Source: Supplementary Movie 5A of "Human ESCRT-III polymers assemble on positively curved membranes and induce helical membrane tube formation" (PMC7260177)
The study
The authors mix purified human ESCRT-III proteins (CHMP4B, CHMP2A, CHMP2B, CHMP3; mostly C-terminally truncated) with artificial membranes, and ask how membrane shape affects protein assembly and how assembly affects membrane shape. No cells are involved.

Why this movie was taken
To follow one small lipid vesicle in real time by high-speed atomic force microscopy. The vesicle sits on mica in buffer. It is first imaged with CHMP4B, then CHMP2B (1 µM) is added; printed labels show which proteins are present. The CHMP4B concentration is 2 µM in the main text; the supplementary legend is inconsistent on this. There is no fluorescent marker: the image is surface topography, and the colours presumably encode height (no colour scale is given). Single panel, shown as a tilted surface view. Images were captured at 1 frame/s; the printed clock runs from 0 to 1088 s. Scale bar 100 nm. Movie 5B is a second example.

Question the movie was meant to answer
Does the shape or size of the vesicle change under each protein condition and, if so, when, where and how?

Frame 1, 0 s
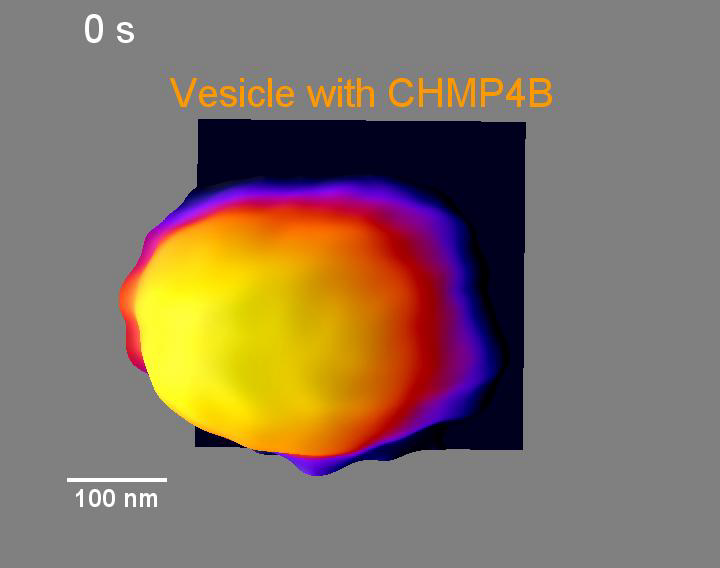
The system is a closed lipid bilayer enclosing buffer, adsorbed on mica, with purified human CHMP4B in the surrounding solution and able to reach only the outer leaflet. In cells, ESCRT-III subunits polymerise on membranes during multivesicular body budding, cytokinetic abscission and membrane repair. CHMP4B is the main filament former, and in other work it assembles into flat spirals and rings. CHMP2A with CHMP3, or CHMP2B, which does not need CHMP3 to bind membrane [PMC8033747], is thought to join later and change the polymer's curvature and stiffness. There is no Vps4 or ATP mentioned here, so any shape change would have to come from protein binding and assembly, membrane tension and adhesion to mica. The experiment asks whether CHMP4B alone deforms the vesicle, and whether adding CHMP2B does.

At the start, with CHMP4B present, the vesicle is intact and stands as one broad, rounded mound, so adhesion has not ruptured it into a flat bilayer patch. Its main body is roughly 260–290 nm across, and its foot reads as about 370 nm. That is wider than the roughly 330 nm scan, because the perspective view enlarges whatever stands high, so widths are best compared with one another. Its top is smooth with only shallow undulations, and it carries no neck, tube or bud. No filaments or spirals are resolved, so the frame cannot show whether CHMP4B is bound or polymerised; a soft, high vesicle could hide a thin coat. The flanks may be broadened by the scanning tip. This is the baseline shape.

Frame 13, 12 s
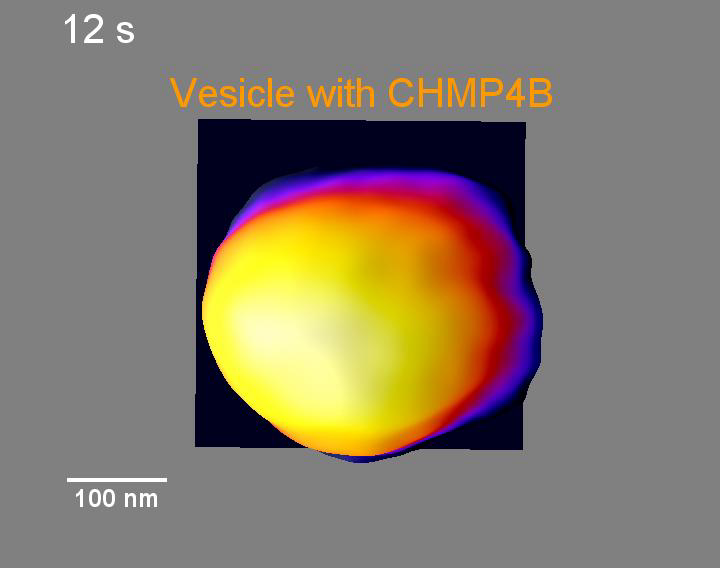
With CHMP4B alone, the vesicle undergoes no sustained remodelling over these 12 s. It stays a closed, broad mound, with no neck, bud or tube, so its membrane still holds its contents and adhesion to mica has not collapsed it. Its outline wavers from second to second: a slight point or bulge along the flank appears and is gone within a couple of frames. A polymer pulling the membrane into a new shape should instead give a change that persists and grows. The wavering more likely reflects a soft bilayer yielding to the tip, imperfect tracking of its steep sides, and perhaps some thermal motion.

The crest reads somewhat higher from about 6 s onward, but it also rose at 2 s and fell back by 4 s, so swelling or stiffening cannot be claimed yet. The whole vesicle also shifts sideways, probably by stage drift or sliding on mica. CHMP4B may already coat it, but no filaments are resolved.

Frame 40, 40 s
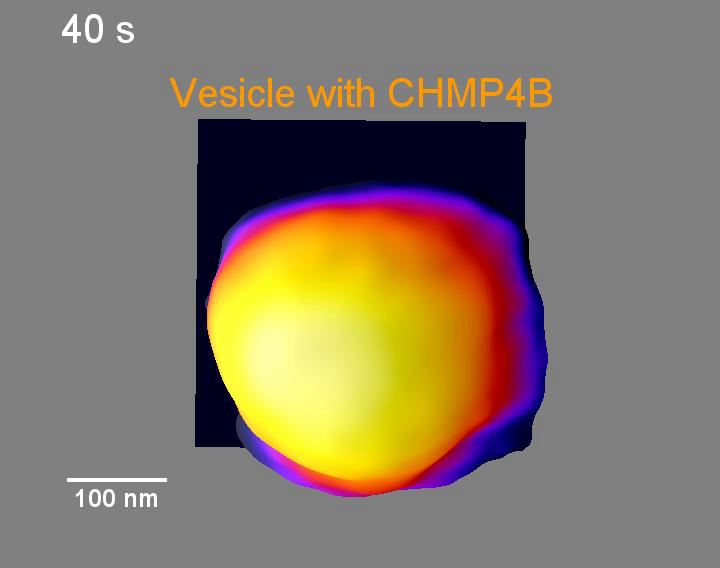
The vesicle keeps its shape for another 28 s with CHMP4B alone: it remains one closed, rounded mound of about the same breadth, with no lasting bud, neck or tube. Its crest swings up and down every few seconds, low at 20 and 26 s, high at 22–24, 30 and 34 s, and lower again by 40 s, so the possible rise noted earlier was not the start of steady swelling or stiffening. An enclosed, nearly fixed volume should not swing this way through slow protein assembly; varying indentation of a soft bilayer by the tip, or small changes in tracking height, is more likely.

Low protrusions around the foot of the vesicle also come and go, differing in place from one moment to the next. They probably reflect poor tip contact on the steep flanks rather than membrane being drawn out. CHMP4B may be bound, but if so, it has not visibly reshaped this vesicle, at least on this timescale.

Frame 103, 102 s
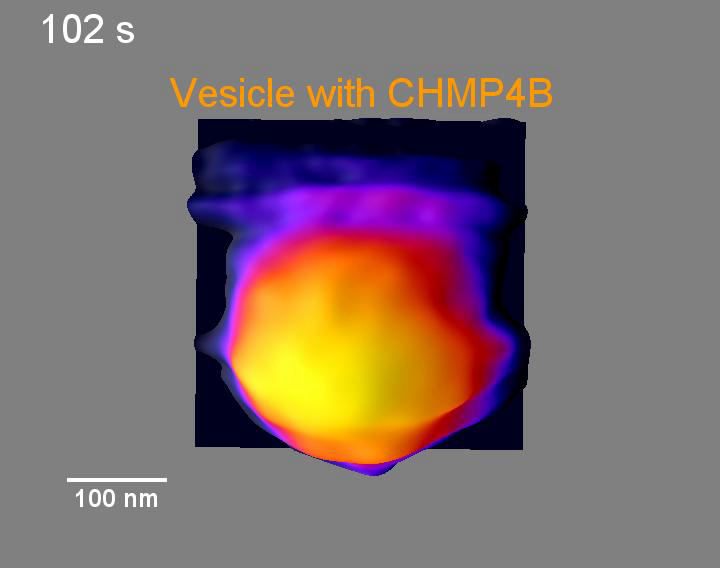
The vesicle holds its closed, broad, high mound until about 70 s, then seems to lose height while CHMP4B is still the only protein labelled. From 74 to 90 s low and high crest readings alternate within seconds, but from about 92 to 102 s the crest stays low in every scan seen, and at 102 s the main body is also narrower, about 210 nm against 270 nm. This low spell has lasted some 10 s, longer than the earlier dips, but recovery is still possible.

If the shrinkage is real, the vesicle may have leaked some of its contents, since flattening at fixed volume should broaden the footprint. A CHMP4B coat constricting the membrane is possible, but no filaments, neck or bud support it. Harder tip pressing or poorer tracking could also explain it.

The low shelf beyond the far flank at 102 s is straight-edged and spans nearly the whole scan width, suggesting unstable tip tracking; spilled lipid or a loose deposit is less likely. Whether the shelf and lower crest persist will help decide.

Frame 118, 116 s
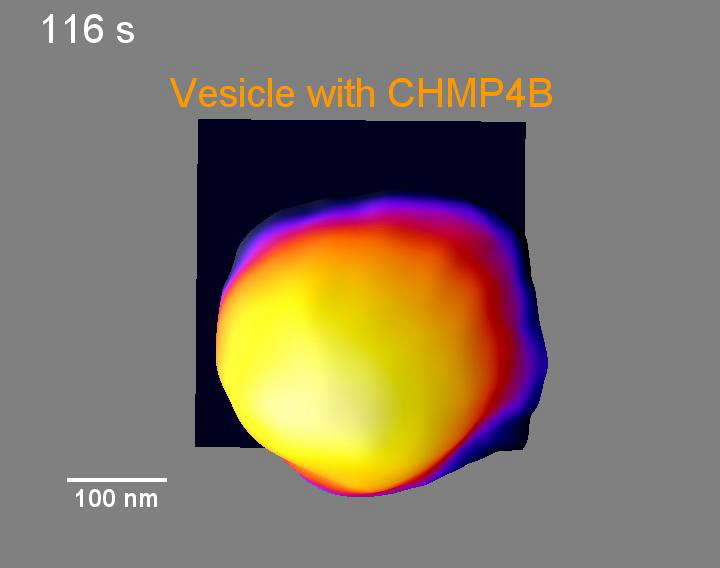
[clock 116 s] The vesicle regains its full size within a few seconds, so it neither leaked nor was permanently constricted while CHMP4B was the only protein labelled. By 104 s its body is broad and round again and the low shelf beyond it has gone. By 108 s the crest is clearly higher, and it stays high through 112 s, dips briefly at 114 s and partly recovers by 116 s. This weakens the leakage suggested in the last note: a vesicle that had lost contents would have no obvious means of refilling under constant buffer.

A tightening CHMP4B coat is also a poor explanation, because ESCRT-III polymers are generally stable without Vps4 and should not release so quickly. The low spell was more likely a soft bilayer pressed by the tip, or poorly tracked, and the transient shelf fits unstable tracking. CHMP4B could still be bound, but the vesicle remains one rounded mound without a lasting bud, neck or tube.

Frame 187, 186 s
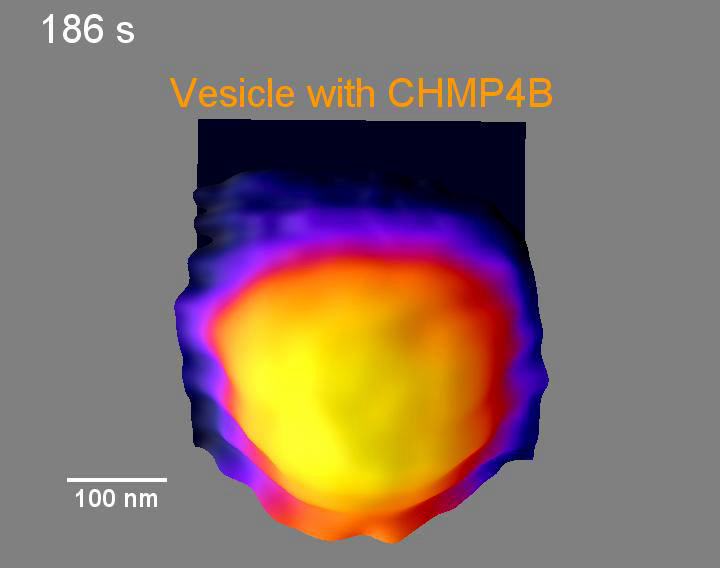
The vesicle remains a single closed, rounded mound after another 70 s with CHMP4B alone, with no lasting bud, neck or tube. Its crest is highest near 128–132 s, then swings from moment to moment until about 168 s. From about 168 to 186 s it reads low in nearly every scan, with one brief recovery at 174 s, when the body also looks widest. This is the longest low spell so far, and the main body narrows somewhat with it, but it resembles the earlier reversible spell near 102 s, so leakage or constriction by CHMP4B cannot be inferred yet.

What is new is a low skirt around the vesicle's foot, which starts as a local flare at 152 s and surrounds much of the body by 186 s. It has lasted longer than the earlier protrusions. Membrane spreading on mica, or protein and lipid collecting there, could produce it. However, its scalloped, scan-line-like edge fits a tip failing to follow the steep flanks, which is more likely. A lower crest with a persistent skirt would favour real flattening; recovery of both would argue against it.

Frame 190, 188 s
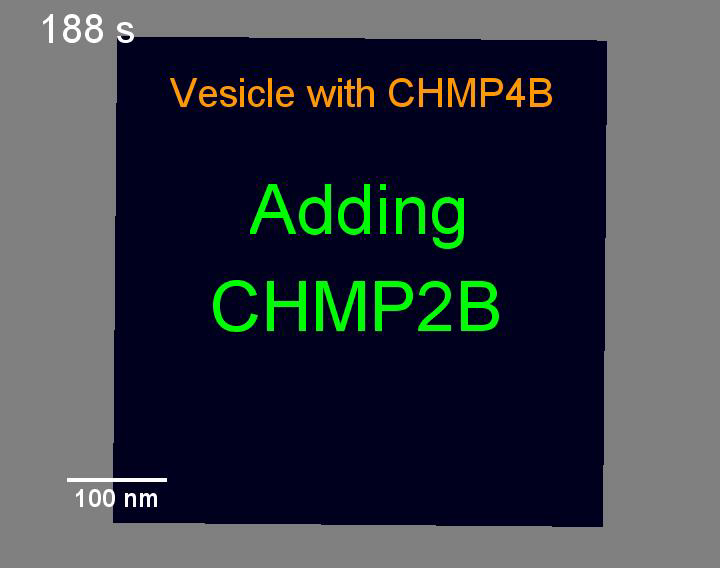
The system now receives its second subunit: CHMP2B is added (1 µM, from the background) to the buffer around a vesicle already exposed to CHMP4B for about three minutes. The vesicle is absent from this frame, but the whole field is blank and featureless, so the tip was probably withdrawn or the data blanked during the addition. Rupture should leave a bilayer patch or lipid remnants, and 2 s is very short for protein to mix in, bind and remodel a membrane, so the blank says nothing about CHMP2B's effect.

The CHMP4B-only baseline is therefore a closed, rounded mound with fluctuating height and no lasting bud, neck or tube. Whether the low skirt seen at 186 s was real remains open. If CHMP4B has polymerised on the outer leaflet, CHMP2B could bind that polymer and alter its curvature or stiffness; CHMP2B can also bind membrane itself. Pipetting could disturb the vesicle too, so a sustained change once imaging resumes will matter more than an immediate jump.

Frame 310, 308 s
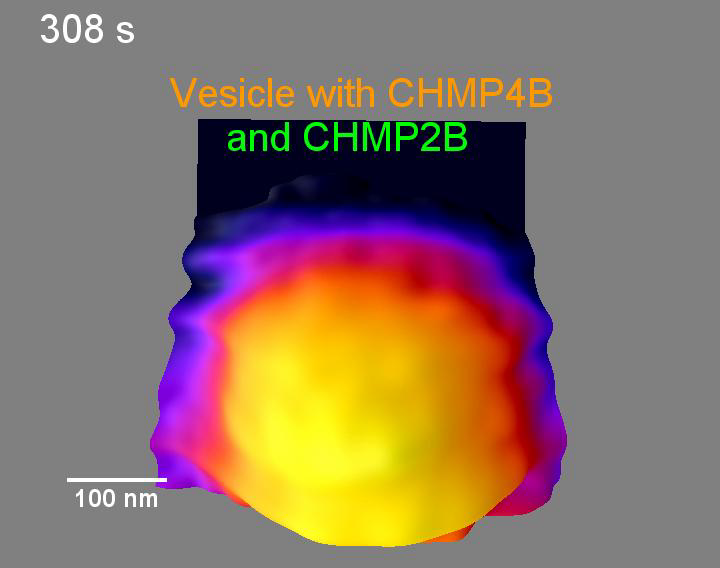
The vesicle has survived the addition of CHMP2B: when imaging resumes it is still one closed, rounded mound, with no neck, bud or tube. Its main body is roughly 290 nm across, and a lower skirt brings it to about 400 nm, close to the earlier range. Its near side appears to reach the scan edge, so a modest size change cannot be excluded.

The field stayed blank up to 306 s, so by the clock about two minutes of CHMP2B exposure went unseen. That is probably long enough for the protein to reach the outer leaflet and bind membrane or any CHMP4B polymer, but no coat is resolved. Any such binding has not yet produced obvious constriction or collapse.

The crest reads as low as it did at 186 s, and the scalloped skirt is still there, so the vesicle looks much as it did just before the addition. Real flattening therefore remains possible, although the ragged flanks still suggest poor tip tracking. This is the starting shape for the two-protein phase.

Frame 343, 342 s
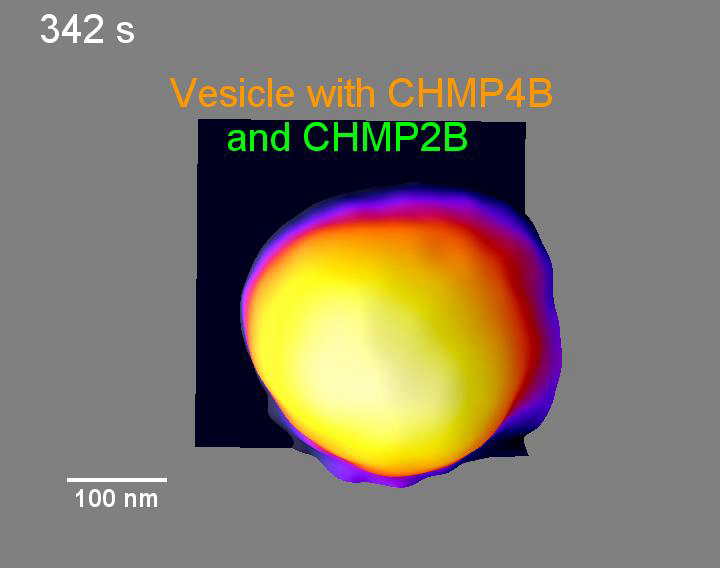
The vesicle now reads as a rounder, higher dome with steeper sides, and shows no neck, bud or tube with CHMP4B and CHMP2B present. Its skirt shrinks sharply between 314 and 320 s, cutting the apparent footprint from about 400 to 360 nm, and to about 320 nm by 342 s, while the main body keeps nearly the same width, about 260–270 nm. The crest stays low until about 332 s apart from one brief rise, then climbs through 336 s to its highest in this interval at 342 s. This recovery argues against lasting flattening at 186 s.

Protein binding could stiffen the membrane so that it resists the tip; in other work CHMP2B made small vesicles about three times stiffer under high-speed AFM [PMC8033747]. However, the skirt vanishes within seconds and the flanks smooth as the crest rises, so gentler force or better tip tracking is more likely. That strengthens the view that most of the skirt was never spread membrane. The remaining skirt lies mainly on one flank, as expected if the tip loses contact there. Persistent height and roundness would favour stiffening, but would not exclude a changed imaging force.

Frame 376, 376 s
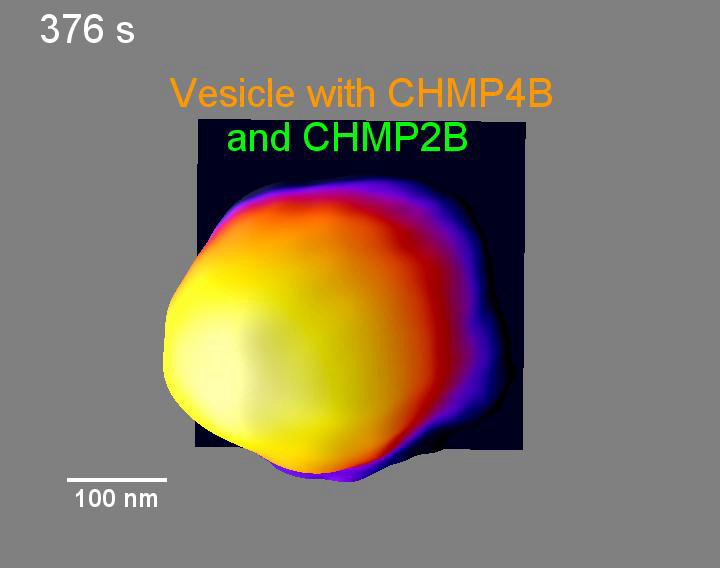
The vesicle keeps the rounded, high dome it had reached by 342 s, so with both CHMP4B and CHMP2B present it has neither collapsed nor developed a visible neck, bud or tube. Its crest peaks near 348 s, reads lower by 370 s and is high again at 376 s. That persistent roundness is compatible with a protein-stiffened membrane, but the height still swings reversibly and no coat is resolved.

Between 370 and 376 s the whole vesicle shifts sideways by roughly 60 nm, much faster than its slight earlier movement. It was probably recentred by a scan offset or slid on the mica under the tip; membrane remodelling should not carry the whole body along. The new blunt bulge is probably where the scan edge cuts through the high flank, not a bud.

The opposite flank, now inside the scan, has a wider skirt than before; scan-edge clipping means the 320 nm footprint in the last note was only a minimum.

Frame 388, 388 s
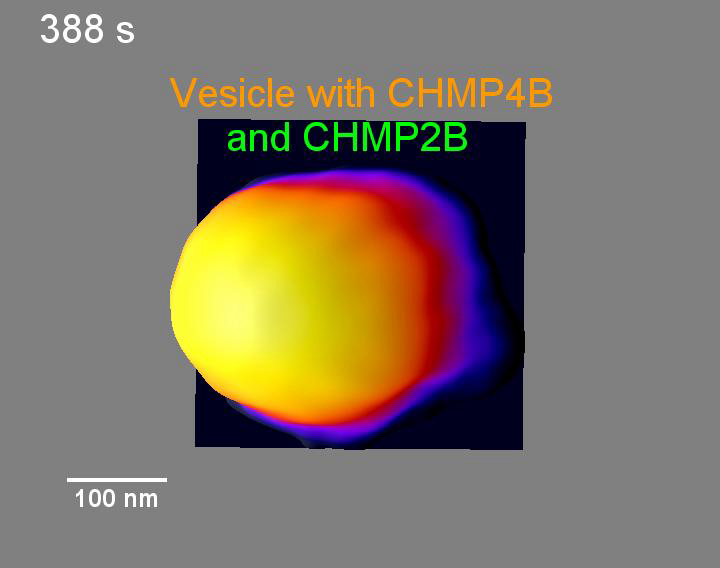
[clock 388 s] With CHMP4B and CHMP2B present, the vesicle remains one closed, rounded dome, but its main body now reads narrower and lower. Along the axis parallel to its clipped side, the body drops from about 280 to 240 nm between 376 and 380 s, then stays near that size to 388 s. The crest is lower from 380 s onward, with no neck, bud or tube.

Narrowing together with lower height would mean lost volume, as if a contracting protein coat had squeezed contents out through a leak. However, most of the change came within 4 s, and the similar spell at 102 s reversed completely, so a softer tip response, or a position shift that alters how much near flank is scanned, is more likely. The one-sided foot flare grows, shrinks and grows again, which fits poor tracking better than a membrane tube. Continued narrowing over tens of seconds would favour real remodelling.

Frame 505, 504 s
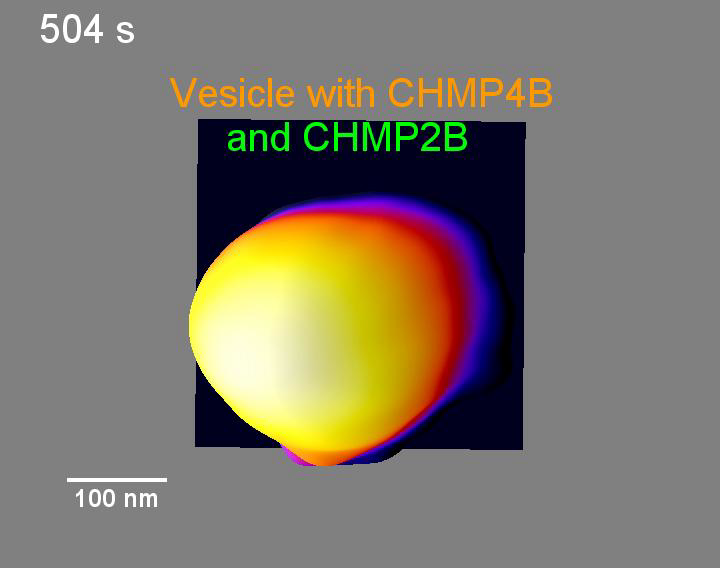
The vesicle regains height but not breadth, so part of the narrowing first seen at about 380 s has lasted two minutes. Its crest swings at first, low near 398 and 424 s, then from about 446 s stays high and unusually steady. The main body, compared at equal crest height, is about 220 nm across against about 240 nm at 340–370 s and 250 nm with CHMP4B alone. A leak should have lowered the crest as well; a rounder, stiffer vesicle or closer tip tracking of the flanks fits a tall, narrower dome better. CHMP2B is known to stiffen small vesicles [PMC8033747], but clipping at two flanks after slow drift of about 30 nm makes the exact width uncertain.

The near end, evenly rounded up to about 440 s, carries a small lip by 476–504 s, with a second, fainter foot beside it. The lip stays in one place over these scans, but sits where the scan edge cuts the flank, so clipping or the first trace of a bud could produce it. The flare at the far foot shrinks and loses its point by 484–504 s, again arguing against a membrane tube there. Nearly five minutes after CHMP2B was labelled, there is no clear neck or collapse, and no coat is resolved.

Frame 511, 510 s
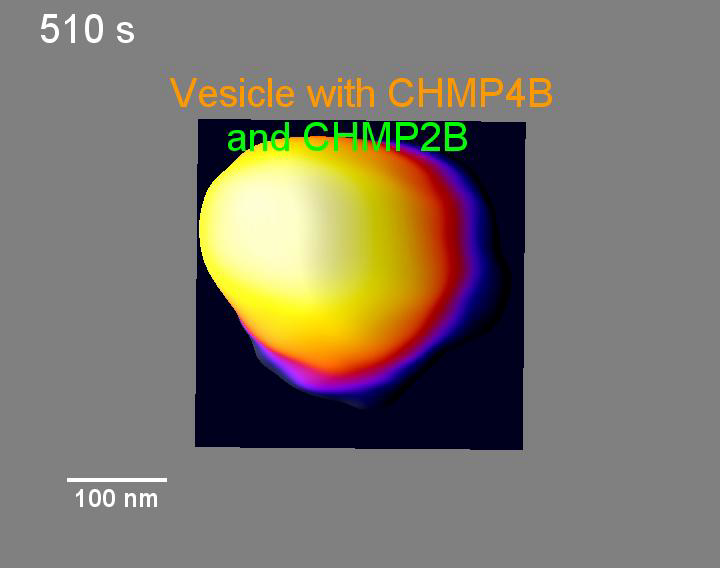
The vesicle moves as a whole while keeping its closed, domed form, so the motion itself needs no membrane remodelling by CHMP4B and CHMP2B. It shifts relative to the scan by about 60–70 nm in 6 s. Like the jump at 370–376 s, this was probably a scan offset or sliding on mica.

The move brings the recently clipped near end back inside the scan. That end is not evenly rounded: it narrows to a low, blunt step in the same place as the lip, with a fainter foot beside it. The lip was therefore probably a real low feature of the vesicle, exaggerated by the scan edge, and not clipping alone. It is far too low and short to call a tube. The opposite flank now appears cut off at the scan edge, so the body's visible extent along that direction is only a minimum.

At 506 s the vesicle briefly looks broader, with a wider skirt, but by 508 s this has reversed, too fast for protein-driven spreading and recovery; disturbed tip tracking is likelier. The crest is high at 510 s, so the vesicle shows no sign of collapse.

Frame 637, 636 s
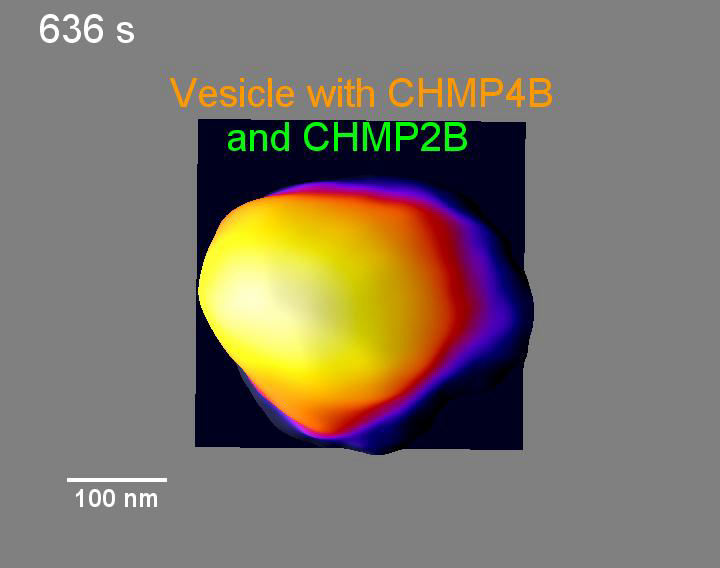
The vesicle's near end is slowly being drawn into a local outgrowth, more than five minutes after CHMP2B was added. The low step seen at 510 s sharpens into a taper by about 550 s and a short, rising point by 605–636 s: it stands some 4 nm proud of the rounded body at 511–550 s, 8 nm at 550–600 s and 16 nm at 600–636 s, while its tip climbs toward the height of the dome's shoulder. Such gradual growth at one fixed site, over two minutes, is what slow assembly of CHMP4B and CHMP2B on the outer leaflet might produce, and is unlike the skirts, which come and go in seconds. No coat is resolved, so pinning to mica or a changing tip could also contribute.

The vesicle stays a closed, high dome without tube or collapse. Its main body narrows slightly further, to about 200 nm at matched crest height, so membrane from the body may be feeding the end. It creeps back by about 40 nm, quickly at first and then more slowly, as expected of scanner creep after an offset. At 636 s the body looks more angular with a wider skirt, resembling earlier reversible episodes, so poorer tip tracking is likely there.

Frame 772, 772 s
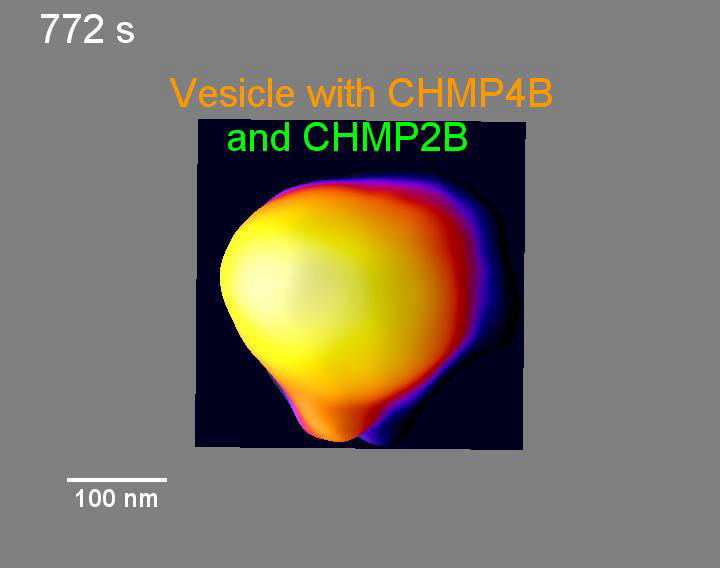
The vesicle's outgrowth sharpens into a distinct nub, nearly ten minutes after CHMP2B was added. The tapered point at the near end stood about 23 nm proud at 645–700 s, weakened slightly at 700–762 s, then from 764 to 772 s stands about 30–36 nm proud in every scan, with concave shoulders and a blunt tip. It is about 70 nm wide, and a lower lobe lies beside it. The rest remains a high dome with a body of about 205 nm at matched crest height, so there is no general collapse.

CHMP4B and CHMP2B assembling on the outer leaflet could stabilise an outward bud or the start of a tube, and the slow build-up at one place favours real remodelling over a passing tracking error. The site kept its place on the vesicle through a jump of about 25–30 nm near 640 s. No coat or filament is resolved, and the nub's blunt end may now be clipped by the scan edge. Persistence or lengthening would support remodelling; quick loss would favour tip disturbance.

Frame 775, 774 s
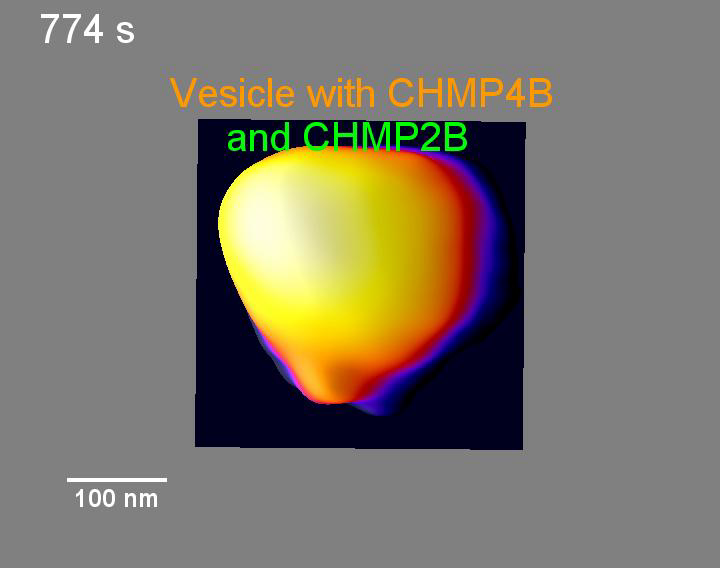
The vesicle keeps its outgrowth while the whole body shifts by about 40–50 nm in 2 s, so the nub belongs to the vesicle and is not created by the scan edge. The dome and nub move together in one step, probably through a scan offset or sliding on mica, as in the earlier jumps. The far flank now seems to be cut off instead, so the body's full size is uncertain.

The nub's blunt end, which the last note suggested might be clipped, now lies well inside the scan. It is a short, low protrusion still about 70 nm wide, with no long tube beyond it. Its shoulders look softer and the near side more tapered, but this could be tracking, as could the fainter lobe beside it. CHMP4B and CHMP2B may be stabilising a small bud, although no coat is resolved. An irregular tip shape could also travel with the vesicle, and 2 s is too short to establish growth.

